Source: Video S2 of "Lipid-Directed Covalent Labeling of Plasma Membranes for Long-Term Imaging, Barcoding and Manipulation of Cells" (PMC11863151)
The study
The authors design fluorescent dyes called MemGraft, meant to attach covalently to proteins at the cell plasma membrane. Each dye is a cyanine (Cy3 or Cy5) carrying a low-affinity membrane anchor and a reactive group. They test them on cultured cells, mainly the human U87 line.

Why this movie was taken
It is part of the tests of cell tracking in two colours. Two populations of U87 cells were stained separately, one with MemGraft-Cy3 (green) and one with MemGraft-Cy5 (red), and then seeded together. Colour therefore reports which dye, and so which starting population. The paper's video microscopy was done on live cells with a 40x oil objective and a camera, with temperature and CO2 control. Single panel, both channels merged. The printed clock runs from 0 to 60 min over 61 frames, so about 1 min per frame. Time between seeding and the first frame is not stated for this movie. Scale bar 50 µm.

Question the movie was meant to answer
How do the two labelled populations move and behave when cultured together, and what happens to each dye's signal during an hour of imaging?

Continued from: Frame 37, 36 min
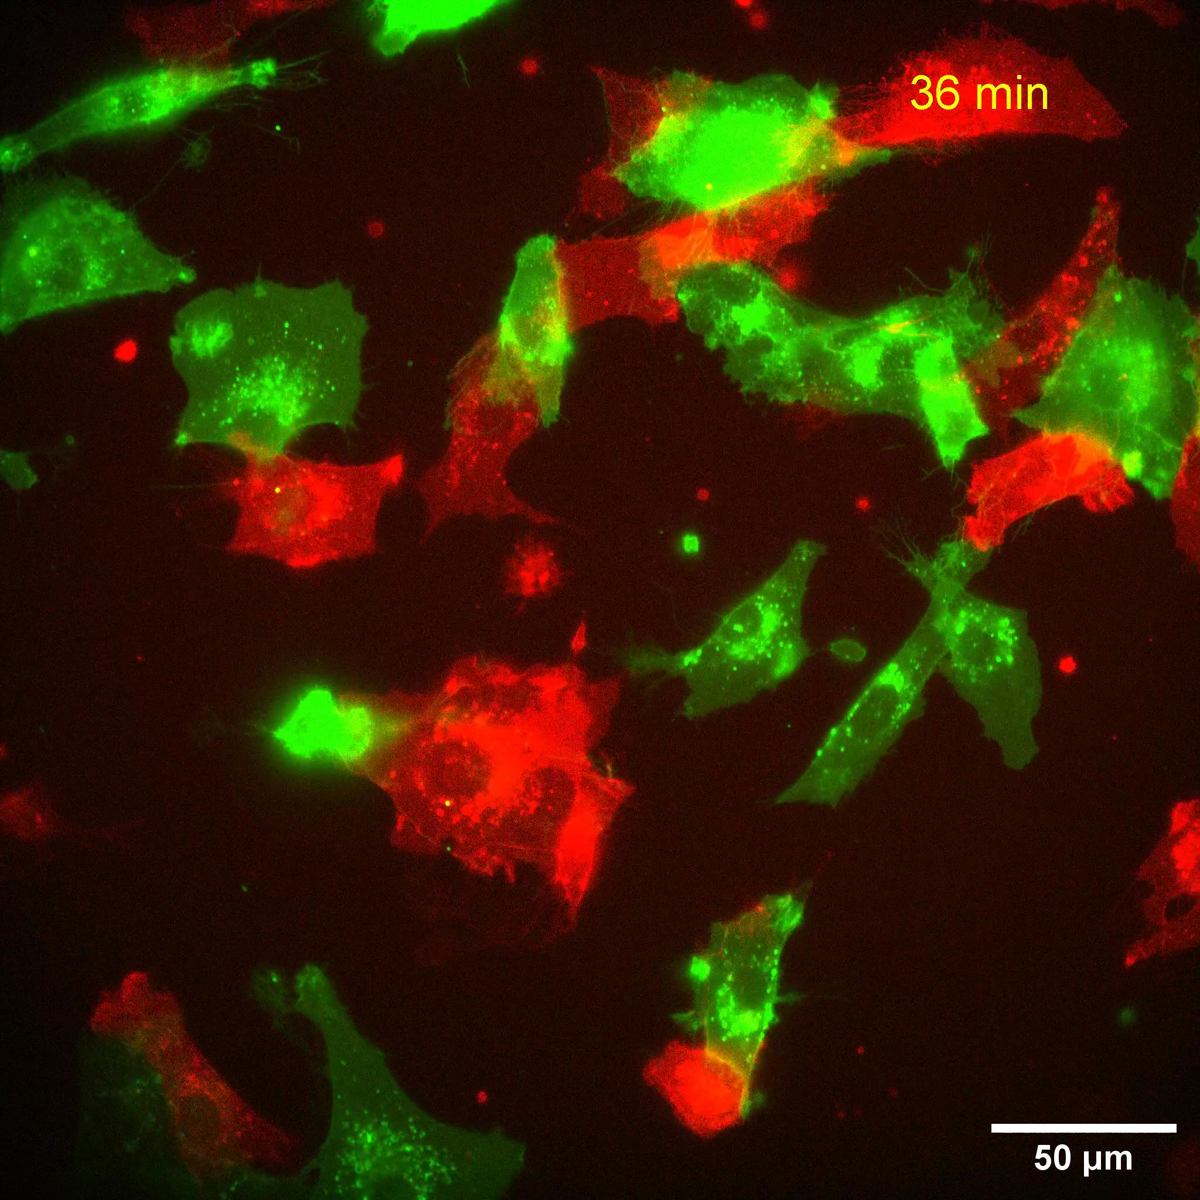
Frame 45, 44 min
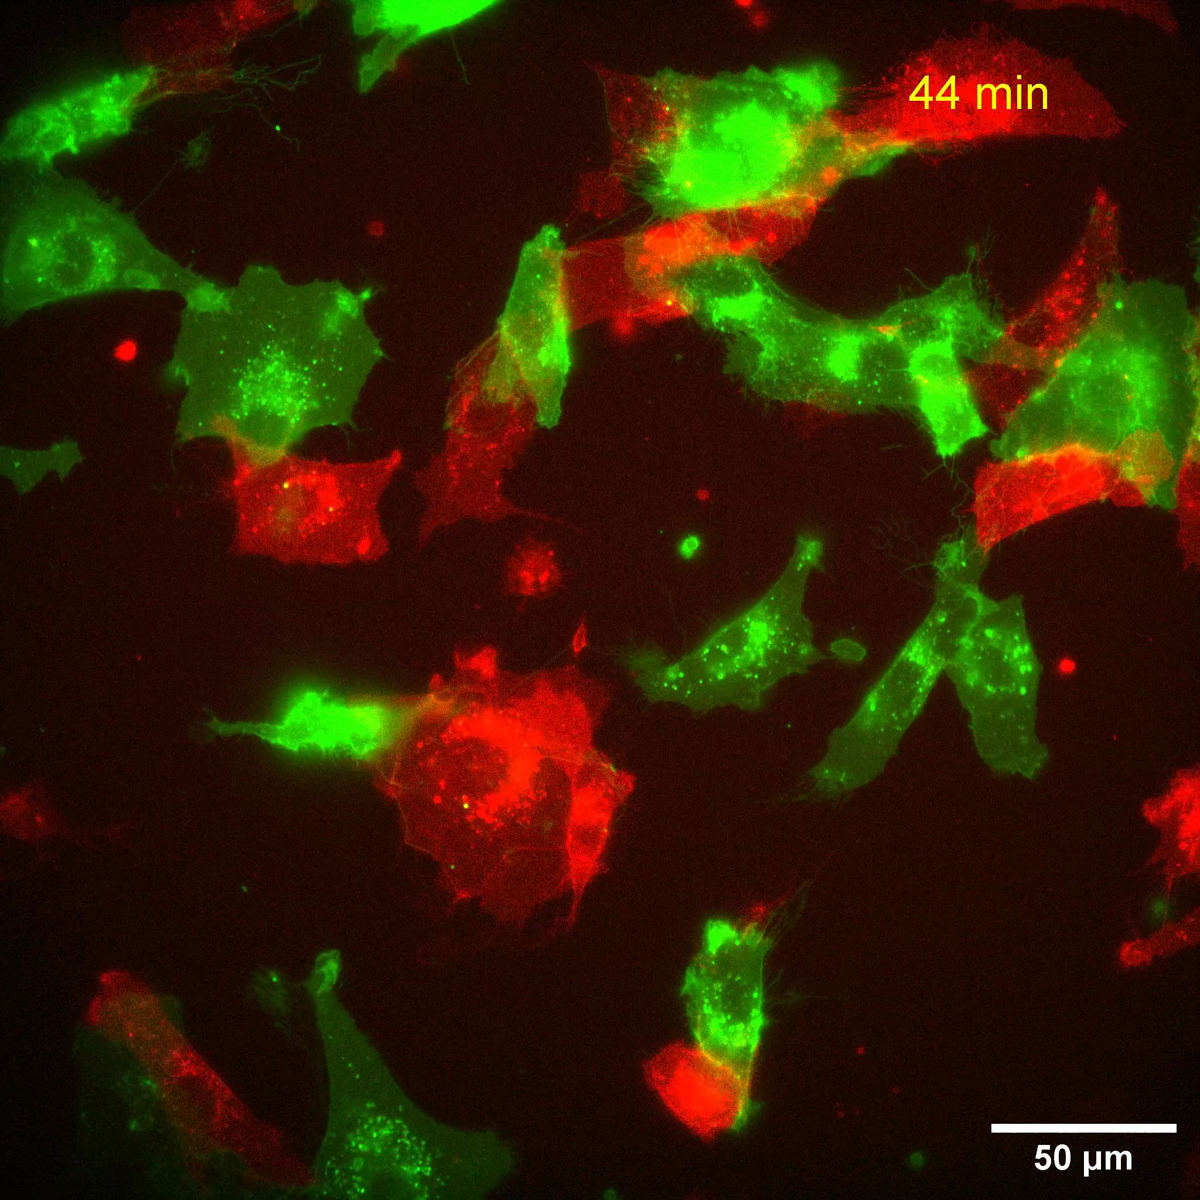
The broad Cy5 cell reclaims the ground it lost at about 30 min. Its lower-left edge is a row of ruffled lobes at 37–39 min that merge into a smooth lamella by 43–44 min, advancing over the faint patch it left behind. Branched actin assembly gaining new adhesions would explain this. A ruffle rises from its upper edge at 43–44 min, while the corner near the anchored body still fails to hold.

The attached Cy3 cell elongates from about 40 min and sends a narrow process some 20 µm away from the Cy5 cell. It is re-spreading, so its rounding was not division in this window.

Two Cy3 cells let go. The upper-left spindle cell pulls in about 30 µm of one end within about a minute, by 39 min, leaving branched retraction fibres. In the lower pair, the Cy3 tip recoils between 41 and 43 min, exposing Cy5-labelled strands, probably left by its Cy5 partner before 23 min.

At the left, a Cy3 cell makes a new contact: its tip meets the Cy3 cell of the upper-left pair at about 37 min and then lengthens onto it as a bridge. That cell's folded patch resolves into rings by 38 min, probably macropinosomes.

Cy5 fading is now general: small isolated bodies have lost about 60% of their signal, against about 10% for Cy3 across the field.

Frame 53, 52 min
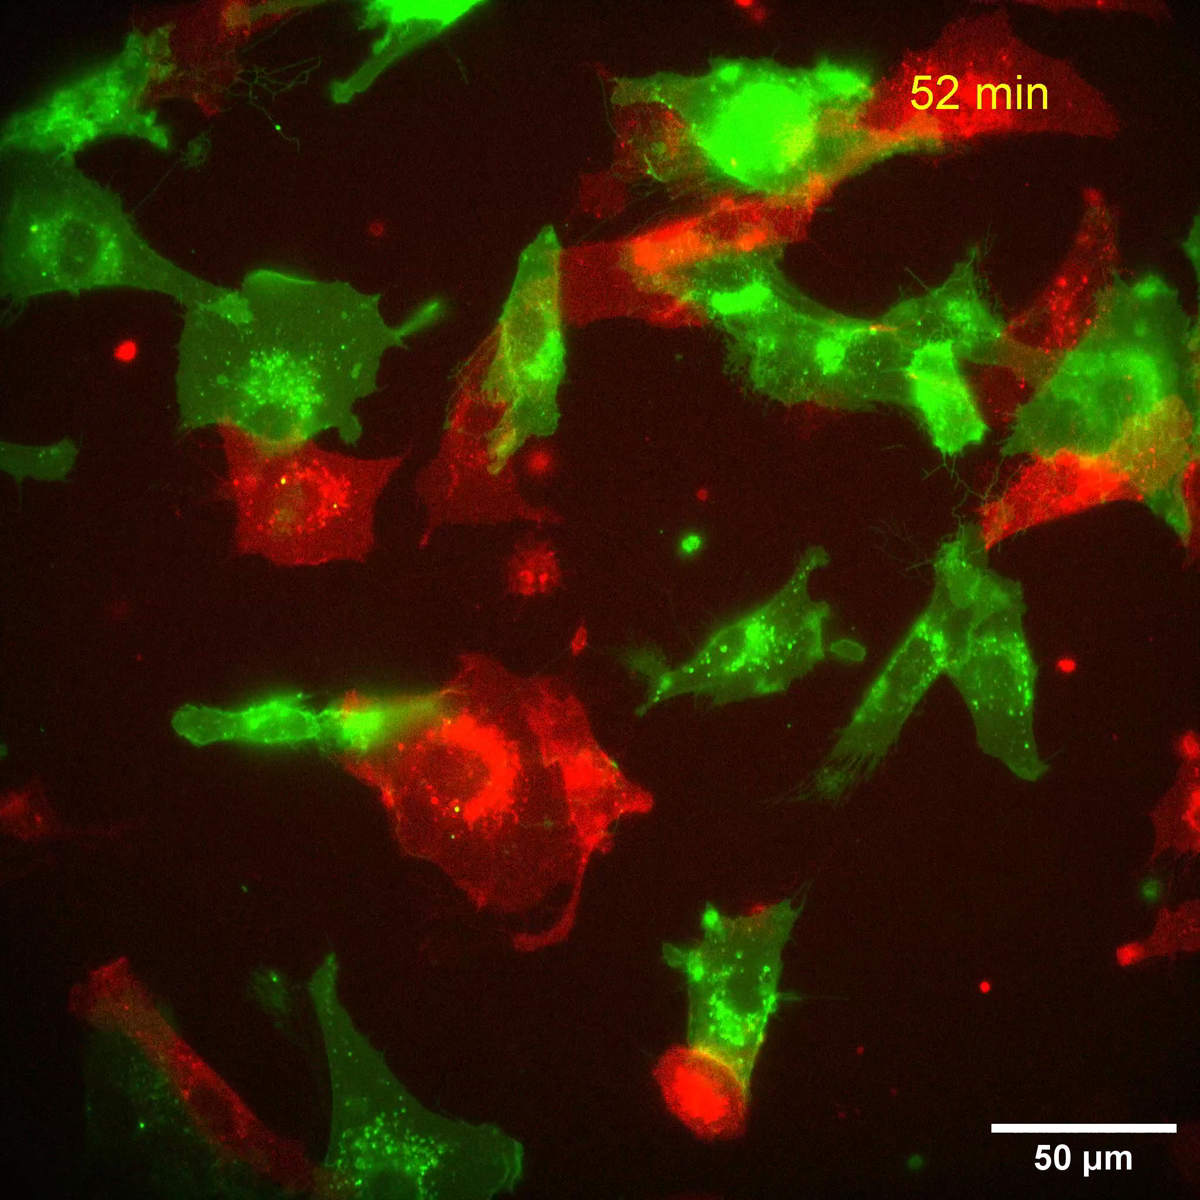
The Cy3 cell beside the broad Cy5 cell completes most of its recovery from rounding. Its narrow process thickens and lengthens about 10 µm while the body thins enough to outline a probable nucleus. New adhesions along the process probably let actomyosin tension flatten the body; the end over the Cy5 cell remains bright.

The broad Cy5 cell again pushes one side and pulls another. A right-hand lobe and a left margin advance while the sheet beside its lower tail recedes, leaving a hooked strip. Its upper lobe flattens but draws back from the anchored body.

In the upper-left pair, the Cy3 cell raises a folded sheet that collapses between 51 and 52 min into a narrow finger, probably because it failed to adhere.

The central Cy3 spindle extends some 12 µm over its Cy5 neighbour, making new mixed signal by overlap. In the lower pair, the Cy3 cell re-spreads toward its retraction fibres and the Cy5 strands. Cy5 keeps fading: small isolated bodies have lost about two thirds of their signal, while total Cy3 is down about 11%.

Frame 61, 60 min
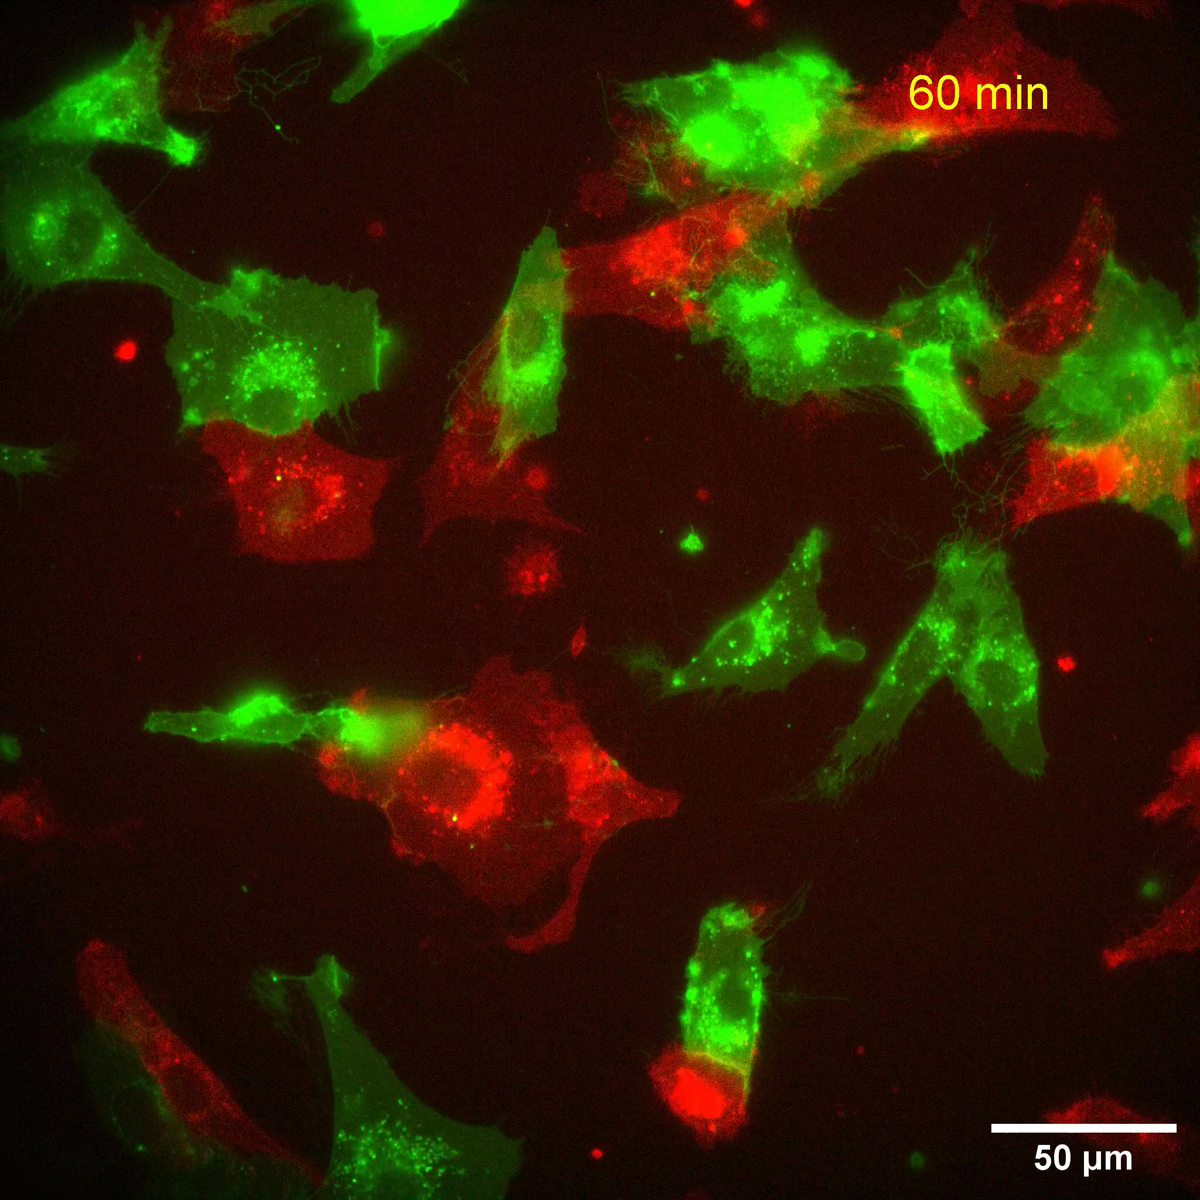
Two Cy3 cells touch labelled material beside them by 60 min. The cell to the right of the broad Cy5 cell sends a short arm to an isolated Cy3 body, which it had also probed at about 50 min, and the cell at the bottom widens its tip into a side branch that meets a faint Cy3 patch. Both pieces were there at 0 min, so which cells shed them is unknown; anchored fibres may guide the contact, or the arms may simply meet them.

Elsewhere, cells release. The Cy5 cell at the right edge withdraws its pointed end at about 55–56 min, while the Cy3 fibres beside it stay put; its other side overlaps its Cy3 neighbour, and Cy5 puncta show in the mixed area. The lower-pair Cy3 cell narrows at 57–58 min, leaving retraction fibres.

The broad Cy5 cell pushes its right lobe out about 7 µm and its left lobe slightly less. Its Cy3 neighbour's outer process also lengthens, but the end over the Cy5 cell shortens and blurs, probably lifting.

The two dyes last differently. Small isolated Cy5 bodies that do not move have lost about 70% of their signal in an hour, and Cy5 over the field more than half, while Cy3 is down about 12%. Loss from stationary bodies points mainly to Cy5 bleaching, although slow dye loss could contribute. Both populations remain distinguishable, without wholesale dye exchange.

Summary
U87 cells move by competition between actin-driven protrusion, substrate adhesion and actomyosin pull; MemGraft shows the membrane, and the forces are inferred. The broad Cy5 cell retracted a corner by 6 min, spread again by 14 min, opened a gap from about 15 to 21 min, and closed it by about 36 min. It then reclaimed its lower-left ground by 44 min, with little net travel. Its Cy3 neighbour lost its far hold near 16 min, was compact by 28 min, and re-spread from about 40 min to 60 min without dividing. Other releases were abrupt: a right-edge Cy5 cell came off a Cy3 cell at 16–21 min, the lower-pair Cy5 cell recoiled at 23 min and its Cy3 partner at 41–43 min. Retracting cells left fibres and anchored membrane remnants. In the upper-left Cy3 cell, ruffles collapsed into labelled rings at 22–27 and 36–38 min, consistent with macropinocytosis. Puncta persisted in Cy3 cells and could be read around the broad Cy5 cell's nucleus from about 30 min, consistent with endocytosis.

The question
The movie answers partly. Both populations crawl, overlap, release and re-spread alike, with no obvious sorting by dye, and most cells stay identifiable by dye throughout. Mixed signal mostly follows overlap: the Cy3 process over the broad Cy5 cell emerged at 6 min and was covered again by 14 min; Cy5 over the right-edge Cy3 cell fell by more than half at 16–21 min while Cy3 did not change; and the Cy3 flank uncovered at 23–28 min showed mainly Cy3. Small transfers cannot be excluded. The dyes last differently. Total Cy3 falls about 12% in the hour, and stationary Cy3 bodies keep about 80–100%, much as in the paper's Cy3-only movie, where they stay within about 5% for the first hour. Cy5 declines steadily from the start: by more than half over the field and by about 70% in small, unsaturated, stationary bodies. Those bodies are not retracting or flattening, so bleaching under this illumination is the likeliest cause, with dye loss possible. Early saturation hides part of the loss in bright cells, only one field is shown, and covalent attachment is not tested.

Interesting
1. Retraction fibres and remnants may act as a short-term path memory. Cells re-spread along or toward them at 9–14, 21 and 50–56 min, though several contacts failed. Confidence is moderate at best, because cells might reach those places by chance. Cutting fibres by laser, or labelling adhesions, and comparing re-spreading with random directions would test this.

2. Cy5 cells may take up Cy3 membrane. Bright Cy3-positive spots persist on the broad Cy5 cell from at least 16 min and on its upper-left counterpart from about 4 min, both to 60 min, staying near the cell centre; most Cy5 puncta nearby carry no Cy3. Later they coincide with a small local rise in Cy5, which channel crosstalk may partly explain. Confidence is low: they could be debris on the surface. Confocal sections, a lysosome marker and unlabelled recipient cells would separate uptake from debris or free dye.

3. Rounding followed by re-spreading without division, at about 16–60 min in the Cy3 neighbour, suggests lost adhesion and recovery. I am fairly confident that no division occurred, but less sure of the cause. A DNA label with adhesion and myosin reporters would distinguish detachment from a cell-cycle event.

